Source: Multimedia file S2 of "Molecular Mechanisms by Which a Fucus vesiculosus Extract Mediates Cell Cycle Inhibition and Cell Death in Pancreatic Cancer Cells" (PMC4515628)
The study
The authors treat cultured human pancreatic cancer cells and non-malignant cells with Fv1, an HPLC-fractionated hydrophilic extract of the Baltic brown seaweed Fucus vesiculosus dissolved in DMSO, and test how it acts on them.

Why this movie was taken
To follow time-dependent changes in cell morphology during treatment. The cells are probably HPDE (immortalised human pancreatic ductal epithelial cells) with 50 µg/mL Fv1, as in the paper's related still figure, but the movie list does not name the line or dose. Unlabelled transmitted-light images in grey, one field, no fluorescent marker. The paper describes a JuLI Br Live Cell Analyzer taking pictures every 15 min for 24 h; the frame count does not match this exactly, so the movie's true interval and duration are unsure. No clock or scale bar.

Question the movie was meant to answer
How do the shape and behaviour of the cells, including any divisions, develop over time in this culture?

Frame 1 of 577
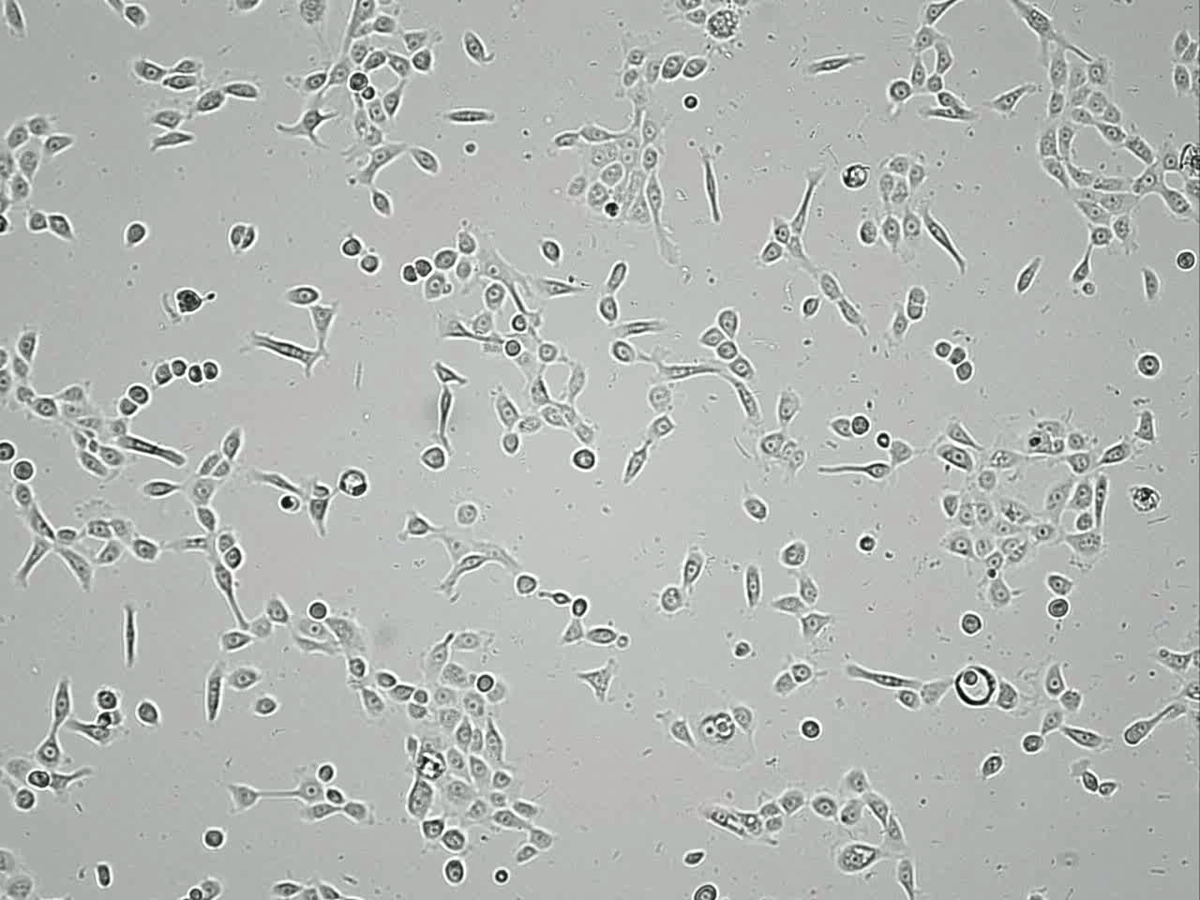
These are adherent epithelial cells growing sparsely on plastic, probably the immortalised pancreatic duct line HPDE. Each cell grips the substrate through integrin-based adhesions, spreads by pushing out actin-driven lamellipodia, and holds its neighbours through cadherin junctions. Such cells normally crawl, gather into islands and divide until they form a sheet. To divide, a cell loosens its adhesions and stiffens its cortex into a sphere, then splits and respreads as two daughters. The experiment asks whether Fv1 interrupts this cycle, by stopping division or by killing cells. This is very probably the treated culture, because the paper's other movie carries the control's file number; that culture starts at a similar density (about 26% of the field covered by cells, against 28% here).

The culture is now well below confluence and mostly attached. Polygonal cells with visible nuclei and nucleoli sit in small cobblestone islands, while cells at the edges and in the gaps are spindle-shaped or send out long processes, as expected of cells with free space to migrate into. Many others are compact, dark-rimmed spheres, some in pairs or short chains. These could be mitotic, incompletely spread or dying, and only their later behaviour can tell. A few swollen cells hold large vacuoles, one of them within a broad, thin lamella, which suggests stress, engulfed material or degeneration already present at the start.

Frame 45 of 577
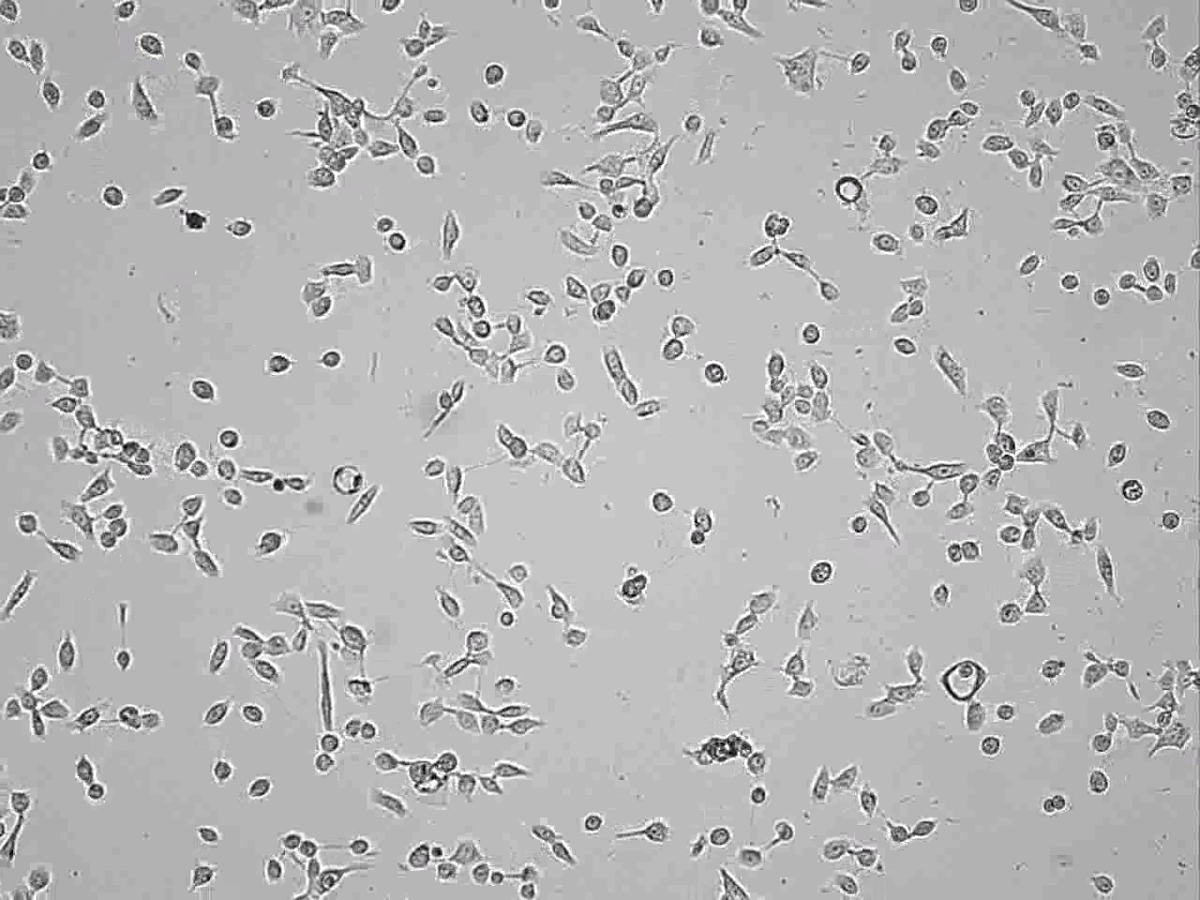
The cells are losing their epithelial grouping: the cobblestone islands come apart early in the interval, and their members become smaller, rounder or teardrop-shaped. Many stay linked by thin, straight strands, probably retraction fibres or tethers left as cell bodies pull back. This suggests actomyosin contraction is now outweighing spreading and cadherin adhesion. Fv1 is a plausible cause, since islands in the probable control movie persist and grow, but a medium or temperature change at the start of imaging is not excluded.

Most cells are still alive and motile, since they keep exchanging neighbours and re-extending processes, and I see no wave of death. The vacuolated cell first loses its broad lamella and is stretched between neighbours with its vacuoles still clear. Then, within a few frames around frame 40, it and the neighbours joined to it pull together into a dark, lumpy clump, a sudden contraction after its anchorage gave way; whether it dies is still open. The large ring-like vacuolated cell stays put, but its rim turns angular, perhaps pulled by attached neighbours. Single spheres and close pairs are common, but none can be traced through a division here, so rounding alone should not be read as mitosis.

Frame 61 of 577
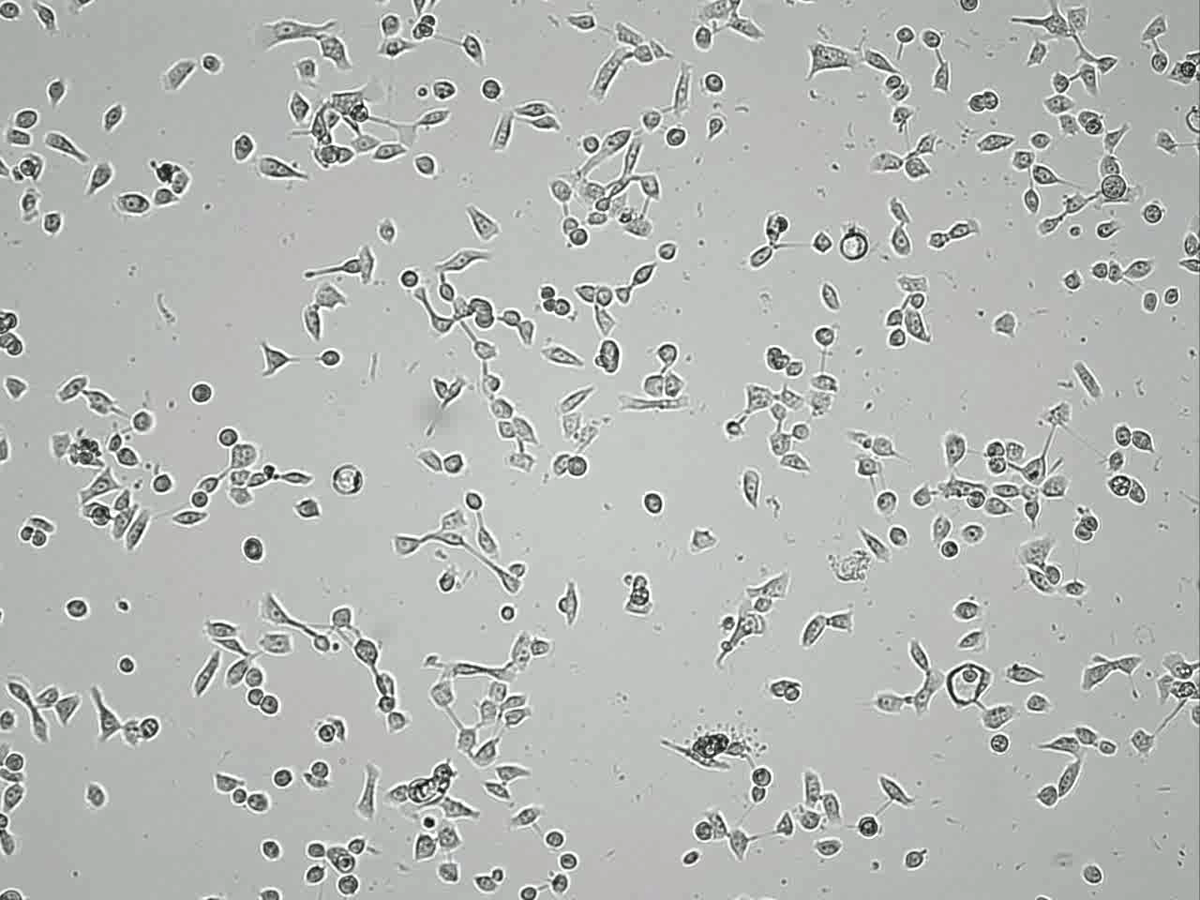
The cells remain loosely linked and motile, and one now shows that the cleavage machinery works. Just above the centre, a spindle cell and a sphere lying on it round up together; one of these two cells then splits within a frame into two small, touching spheres, making three bodies. No neighbour comes in. The daughters are still round and touching when the interval ends, so separation is not yet shown.

In a nearby cluster, cells stack into a grape-like mass, but a flat, spread cell lies beneath it, so overlap explains its lumpiness at least as well as apoptotic fragmentation. The dark clump formed earlier now sheds a spray of granules, as dying cells do when they lose membrane integrity, although retraction could also leave fragments behind. Neither clump proves Fv1 toxicity, since most neighbours stay smooth and keep regrouping into chains.

One long spindle cell holds its shape, then retracts abruptly into a sphere, and a neighbouring spindle rounds up beside it a few frames later. The close pair is therefore two cells meeting and not a division. The large vacuolated cells persist, so their vacuoles are not quickly lethal.

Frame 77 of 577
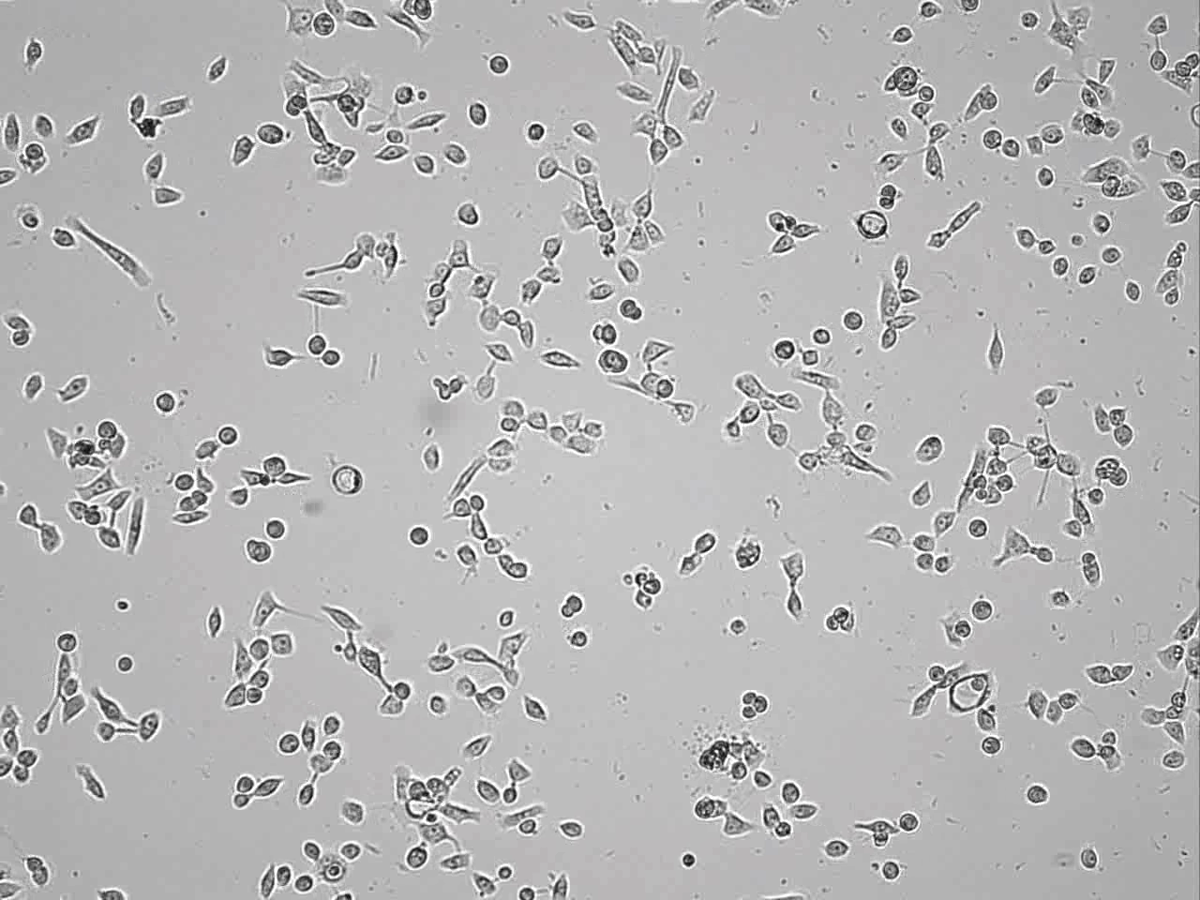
A cell that had just cleaved fails to finish dividing: the two small, touching spheres just above the centre stay together for about eight frames, then become one larger cell, which spreads as a single body. Its furrow probably regressed before the daughters were cut apart, which would leave two nuclei in one cell, though no nuclear marker confirms this.

The culture otherwise stays loosely adherent and motile: cells swap partners through short-lived contacts rather than rebuilding islands. Spreading capacity survives, since one cell far from any island stretches into a long, thick spindle and holds it. Near the large vacuolated cell, an elongated cell rounds up while a second sphere appears beside it, but a loose sphere nearby disappears in the same frame, so the pair most simply formed by contact. Nearby, a granular, stretched cell retracts within one frame into a lumpy sphere, a texture that favours stress over mitosis.

The ghost-like granular remnant moves steadily toward a chain of cells and ends up against them, probably by drift or along thin processes. The debris-shedding clump persists as smooth cells gather beside it, so damage remains local. The vacuolated cell endures, still with a round inclusion, possibly an engulfed cell.

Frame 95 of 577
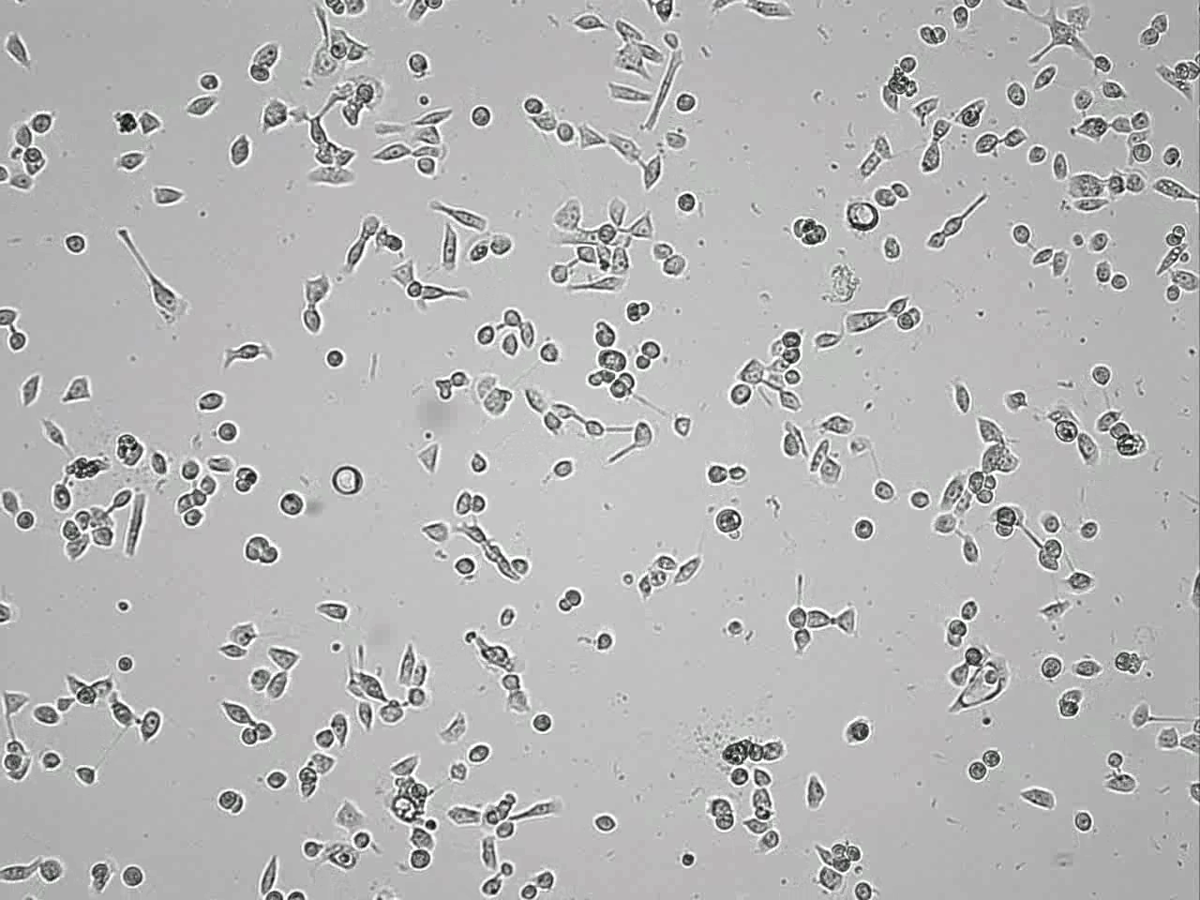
The cells are entering mitosis but their cleavage does not hold. Left of the centre an isolated smooth sphere stays round, pinches into two equal halves, and about five frames later is a single ovoid again, which spreads as one cell. Near the vacuolated cell, a large sphere likewise splits into two half-sized, touching spheres; the pair rolls to a nearby chain and closes into one sphere within about six frames. Furrow regression explains both better than chance contact, because the first cell has no neighbour close enough to confuse it, and the product is presumably binucleate.

Cells elsewhere polarise and regroup. The lumpy, granular sphere flattens into a ragged, spread cell and then rounds up smoothly, so it is alive. The isolated long spindle gathers its body at its wide end, leaving a thin tail, as in migration with slow rear release. Several cells rebuild a small spread island, so cadherin contacts can still re-form. Two spheres below the centre meet by approach, so not every touching pair is mitotic.

Near the debris clump, several touching lobes give way to one compact sphere. The vacuolated cell's ring narrows into a teardrop as the cell stretches, which suggests a deformable, living host. The ghost remnant leaves its chain and ends up alone, favouring drift.

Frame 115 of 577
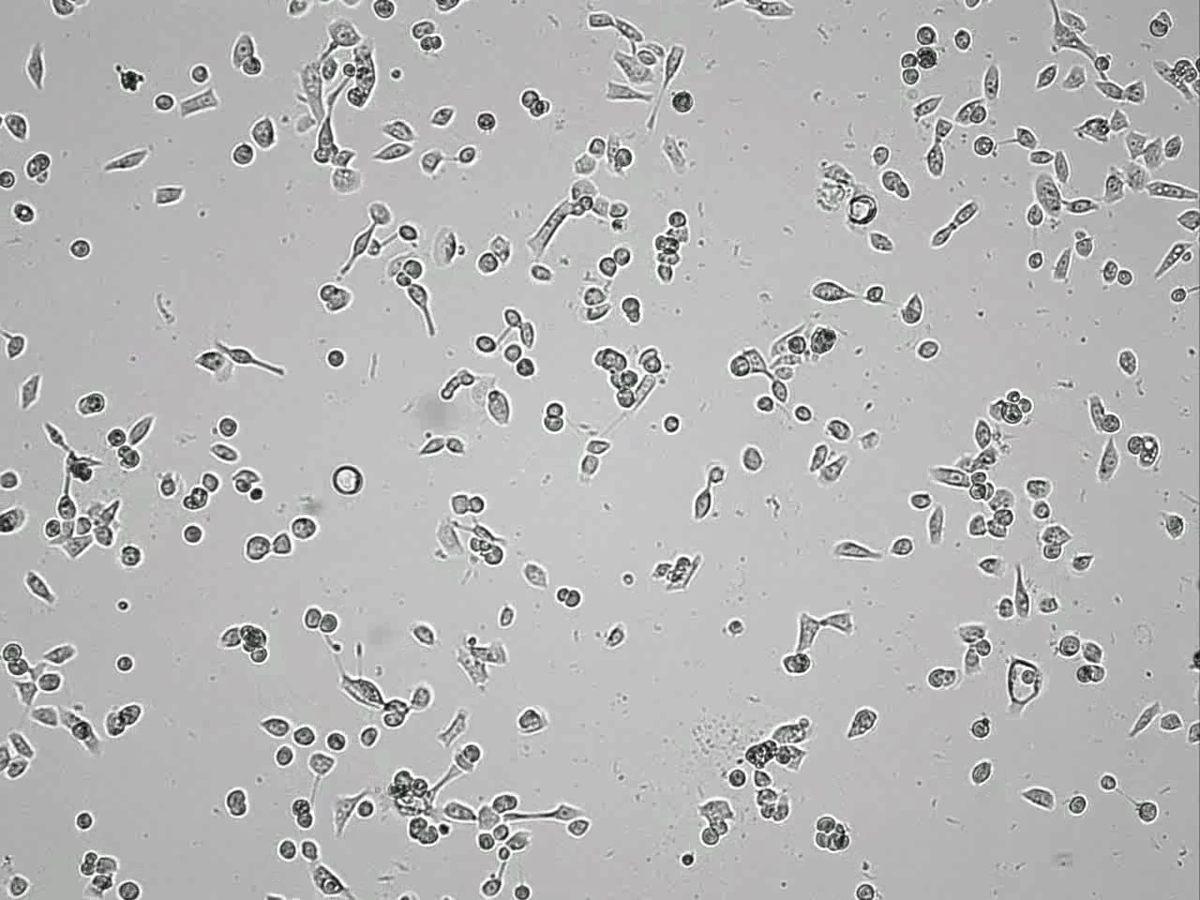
Failed cleavage now recurs in several cells. Right of the centre a lone spindle rounds up, stays round for several frames, splits into two equal spheres, and seven frames later is one ovoid that spreads into a single spindle, with its one neighbour accounted for throughout. Below the vacuolated host, one sphere shows a dark bar across its middle, as a metaphase plate would, then halves and closes again within four or five frames; a neighbouring sphere does the same in about three. Chromosome alignment and furrowing therefore probably proceed, but the furrow regresses. In detached non-transformed cells, weak integrin adhesion is known to block the last step of cytokinesis and can leave binucleate cells [PMC6702736]; whether that or a direct effect of Fv1 acts here is a guess.

Contacts stay temporary: the rebuilt spread island breaks up into a long cell, a short chain and separate spheres. The isolated spindle creeps toward a smaller branched cell, then pulls in most of its tail at once. The curled remnant beside its path was on the plastic before the cell arrived, so the cell did not deposit it.

The vacuolated host loses its long tail, separates from its neighbours and becomes angular around its inclusion, supporting a living, contractile cell. Debris around the damaged clump stays local.

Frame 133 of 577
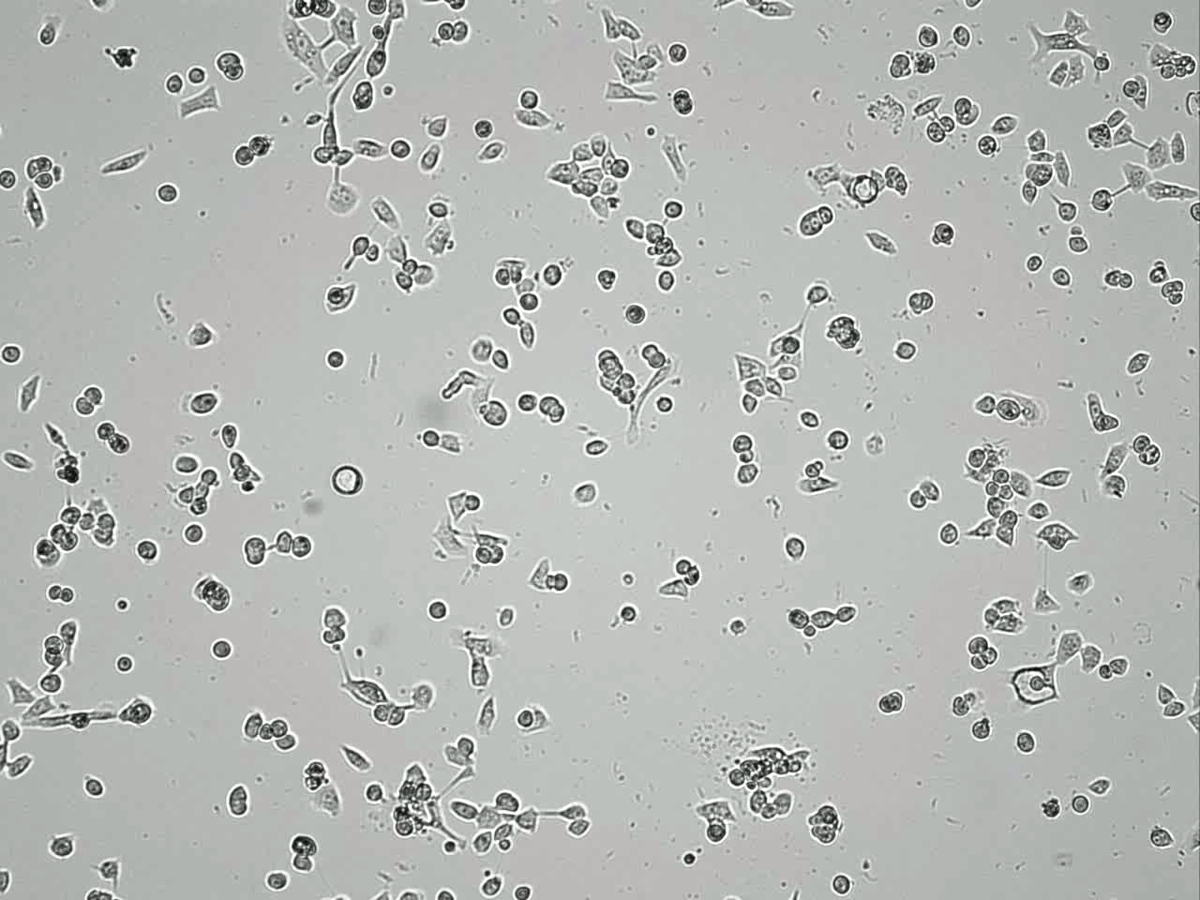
Cells still alternate between spreading and contraction, and another cleavage fails. On the left side of the culture a lone spindle cell gathers into a smooth sphere, stays round briefly, then splits into two smaller, touching spheres of similar size. Within about five frames the halves close into one large ovoid, so this cell entered cytokinesis but did not complete it. To its lower right, a rounded cell tethered to a neighbour shows a dark bar across its middle, probably a metaphase plate, and holds it to the end of the interval without splitting.

A broad cell elongates into a straight cable that ends up reaching a nearly stationary granular sphere. Its anchored ends probably put it under tension. In the upper centre, a long cell and its neighbours condense into a small cobblestone island, presumably through renewed cadherin contacts.

The vacuolated host grows a tail, shortens it, and joins a spread neighbour, supporting my view that it is alive. The ghost remnant leaves the ring-like body, so its lodging there was temporary; drift remains likely. Damage around the debris clump stays local.

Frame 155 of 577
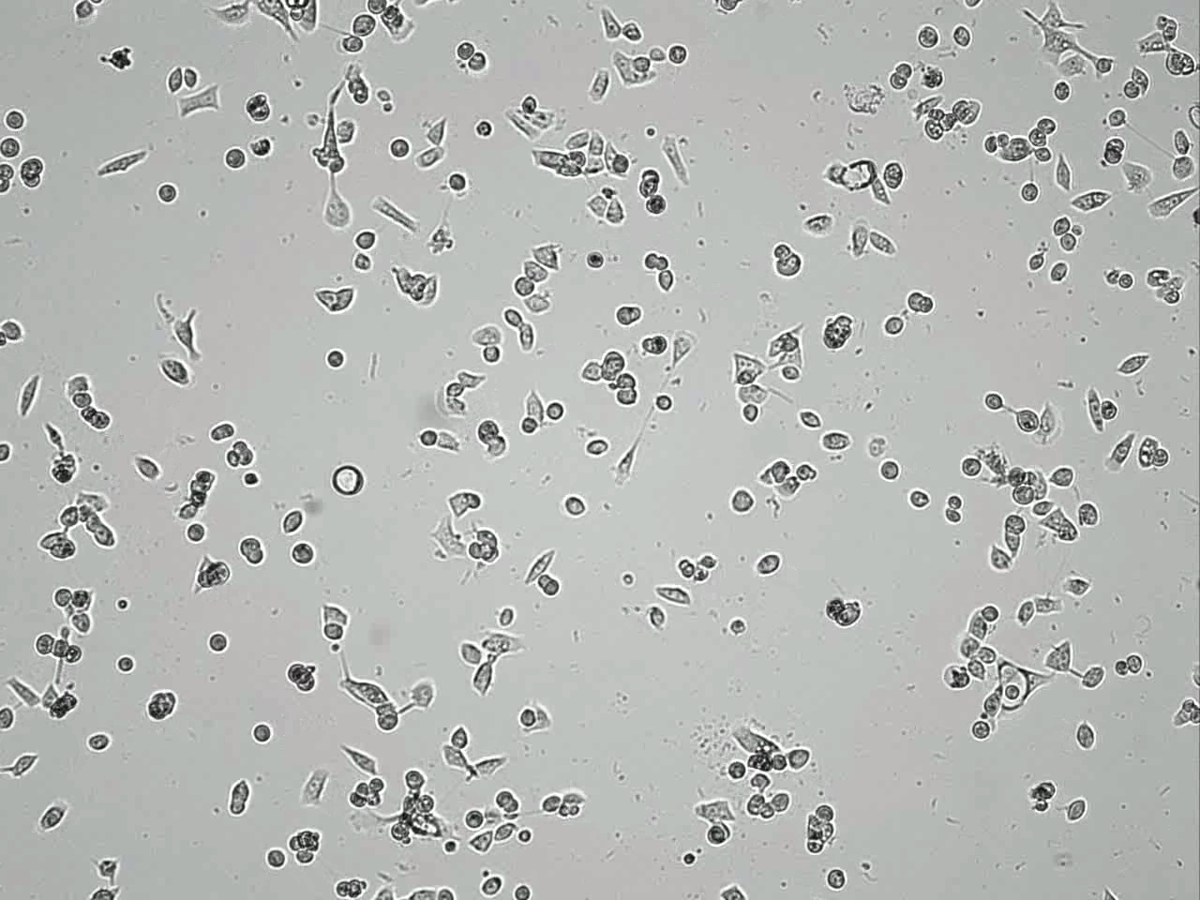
The cells keep converting tension into movement, and the taut cable gives the clearest case. It detaches from the granular sphere, recoils, then contracts into a dark, lumpy body against its neighbours. This supports my guess that anchored ends held it under actomyosin tension. The freed sphere becomes lobed, but whether that is blebbing, irregular cleavage or overlapping cells is unclear.

Cytokinesis keeps failing. The cell that had split on the left is now a single spread cell and crawls as one. Just below it, another smooth sphere splits into two small ones and is one sphere again a few frames later. The tethered cell with the metaphase-like bar becomes two-lobed, but its lobes do not come apart.

Contacts remain reversible. A three-cell chain comes apart and its middle member leaves as a spindle, while a nearby loose group packs into a compact mass. Another cell extends to the curled remnant and touches it, by chance or because it offers grip.

At the debris-shedding clump, a smooth cell with a vacuole spreads out from among the spheres, so some members are still viable. The vacuolated host draws out several arms around its round inclusion, again suggesting active adhesion.

